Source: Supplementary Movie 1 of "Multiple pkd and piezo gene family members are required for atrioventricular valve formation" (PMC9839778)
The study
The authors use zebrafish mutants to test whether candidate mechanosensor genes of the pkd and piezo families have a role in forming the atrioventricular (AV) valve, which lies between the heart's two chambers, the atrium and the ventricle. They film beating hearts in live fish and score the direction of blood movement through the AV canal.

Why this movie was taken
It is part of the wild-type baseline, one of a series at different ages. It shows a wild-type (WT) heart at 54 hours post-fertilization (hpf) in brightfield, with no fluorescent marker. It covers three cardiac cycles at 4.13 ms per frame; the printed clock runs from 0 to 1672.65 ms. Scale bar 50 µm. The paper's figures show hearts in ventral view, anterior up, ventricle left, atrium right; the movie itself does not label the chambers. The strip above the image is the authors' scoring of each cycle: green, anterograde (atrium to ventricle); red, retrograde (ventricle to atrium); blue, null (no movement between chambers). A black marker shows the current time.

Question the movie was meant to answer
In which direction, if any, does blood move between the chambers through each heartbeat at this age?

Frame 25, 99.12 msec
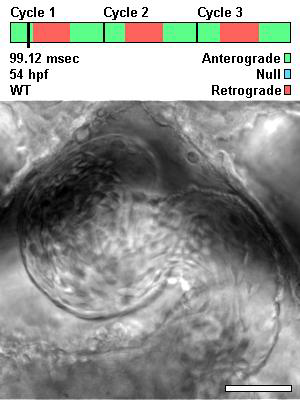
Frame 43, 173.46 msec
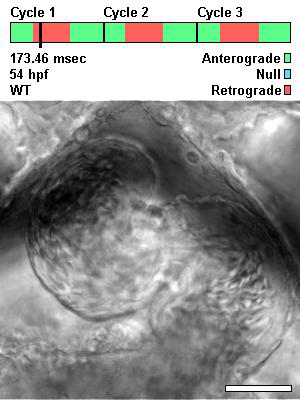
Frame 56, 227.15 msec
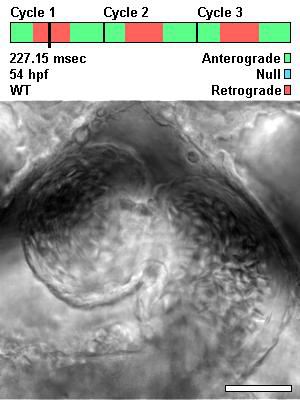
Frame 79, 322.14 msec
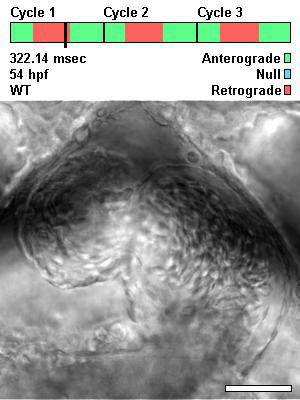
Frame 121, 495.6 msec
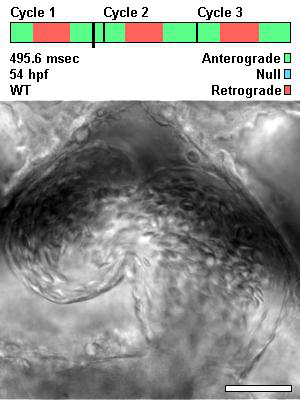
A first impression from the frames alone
The canal may briefly close late in each scored reversal, because blood leaving its atrial side does not prove flow through it. Frames show a straight dark-and-bright band crossing the canal from lower lip to roof at peak ventricular contraction in all three cycles. It is clearest in frames 209-215 and 348, and a thin line remains at 359. Cell texture differs on its two sides, and cells just inside the atrium become individually resolvable around frames 79-82 and 359. My notes called the band non-sealing because atrial cells moved away from it. That argument is weak: a narrowing canal would itself push blood into the atrium with no flow crossing the band. The late red phase could therefore hide a short pinch or near-standstill made by canal muscle and cushions before leaflets exist. An out-of-focus wall pulled taut is an equally live explanation. Closure is inference.

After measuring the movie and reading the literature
Blood still crosses canal stripe as reversal ends
A stripe across the canal of one young zebrafish heart is moving wall, and in all three filmed beats blood still moves backward across it in the last frames of the reversal, although direct proof of flow fails for the earlier frames when the stripe is clearest.

What failed comes first. For the frames in which the stripe is clearest (phase frames 72-80) I could not show directly that blood crosses it. Displacement on the stripe has mixed sign there and at frame 79 reads leftward in all three beats, two above the null. The same test also fails to resolve known fast flow in another movie, so it says neither open nor closed. Labelled optical sections would be needed.

Before leaflets form, blood sloshes from ventricle back to atrium when the ventricle contracts. The first reader saw a stripe across the canal late in that backflow and asked whether the canal was shut.

The stripe is real, in 3 of 3 beats of this one embryo. It sweeps toward the ventricle, and its texture repeats from beat to beat (r up to 0.97) while blood beside it does not. It is therefore wall; which tissue is untested.

Removing the repeating wall leaves a zone poor in visible cells between the chambers through nearly all the red phase. That resembles closure, but the triple mutant shows such a gap in a reversal scored as continuous.

The strongest result concerns the last frames of the reversal. On the stripe itself, cell texture moves toward the atrium at frames 82, 83 and 84 in 3 of 3 beats, above every cross-beat null, and turns back at 85 in 3 of 3. Ventricular cells beside it move the same way at 82-83, 3 of 3. The turn falls at about the end of the authors' red block. So in those frames the canal is not sealed.

For earlier frames an open canal is inferred. Atrium-side cells leave in 3 of 3 beats at 76-78 and 80, pooled ventricle-side motion is into the zone, and streaks span it; but the streak statistic is weak. True arrest looks different: in the pkd1a null phase ventricle-side cells stand still in 15 of 15 cycle-frames. That control is one mutant of another age. I put an open canal at about 70% for frames 60-81.

The paper reports strong retrograde flow at 54 hpf and plots a no-flow share near zero on average, with a whisker to about 40%. Figures S1 and 2 concern 78 hpf. Reversal through a narrow pre-valve canal is known, nearest in PMC2773122, and luminal occlusion by cardiac jelly is a known idea. Little is left as new: a caution that a wall stripe can look like a seal. These data give no reason to change the authors' score.

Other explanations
1) True pinch late in the red phase: below 3% for frames 82-84 (3 of 3 cycles move retrograde). About 15% for some of frames 60-81: for it are the low contrast, different textures, failed crossing test and leftward reading at 79; against it, atrium-side outflow in 3 of 3 cycles at 76-78 and 80, gap streaks, and no stalled ventricular blood as in the pkd1a null phase.
2) Narrowing canal expels blood to the atrium without throughflow: about 10% for frames 60-81. It explains atrial-side motion. Against: ensemble ventricle-side motion is into the zone, but per cycle that motion was mostly not above null before 82, so this is weaker than I first wrote. The zone narrows from 50 to 35 px over frames 54-72, which this rival would also predict in part.
3) Cells leave the plane of focus while the lumen stays open: compatible with the best explanation, not separable in brightfield.
4) Sparse-texture aliasing in the displacement test: likely for frames before 81; not for 82-84, where all cycles agree above null.

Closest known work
Nearest: PMC2773122 (opened). It scores anterograde, retrograde and no flow frame by frame at the AV canal at 36, 48 and 58 hpf and calls the canal a constriction with higher velocities. Same: reversal through a narrow canal before leaflets. Different: the passages read describe no wall band. Left as new: only that a wall stripe in brightfield can be mistaken for a seal, a reading caution.
PMC6463132 (opened): review; cardiac jelly gives end-systolic occlusion of the tubular heart and cushions allow lumen closure. Same: pre-leaflet closure is a known idea. Different: not a measurement of this canal.
PMC3751826 (opened): zebrafish CFD, ventricular contraction reverses flow through the AV canal.
PMC406391 (opened): cushion-lacking cfk mutants toggle blood between chambers.
PMC8794269 (opened): no match for my terms.
Scherz et al. 2008: not found by title, not read.

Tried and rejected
Against my reading: per-cycle crossing test fails at 72-80, and at frame 79 reads leftward in 3 of 3 (2 of 3 above null); frame 81 passes clearly in 1 of 3. A check's pooled 32-px window also read leftward at 73, 74, 79 and 80, and included atrial cells, so a check's narrower windows replace it. Small-window correlation before frame 80 mostly gives wall motion of -1 px/frame. Streak statistic: same-cycle minus null +0.03 to +0.16 at 45-77, negative at 38-44, 78-83 and 84-87. Correlation length: gap 5-8 px along x, but static background is also anisotropic. Contrast alone first suggested closure through nearly all the red phase; rejected as non-specific because the triple mutant shows a dark gap in a wholly red phase. Single-feature tracks (n=3) cross by only 2-4 px relative to a hand-drawn line. Positive control limit: the displacement test does not resolve fast flow in pkd1a frames 24 and 28, so its failure at 72-80 is not evidence of closure. Blood area: uninformative.

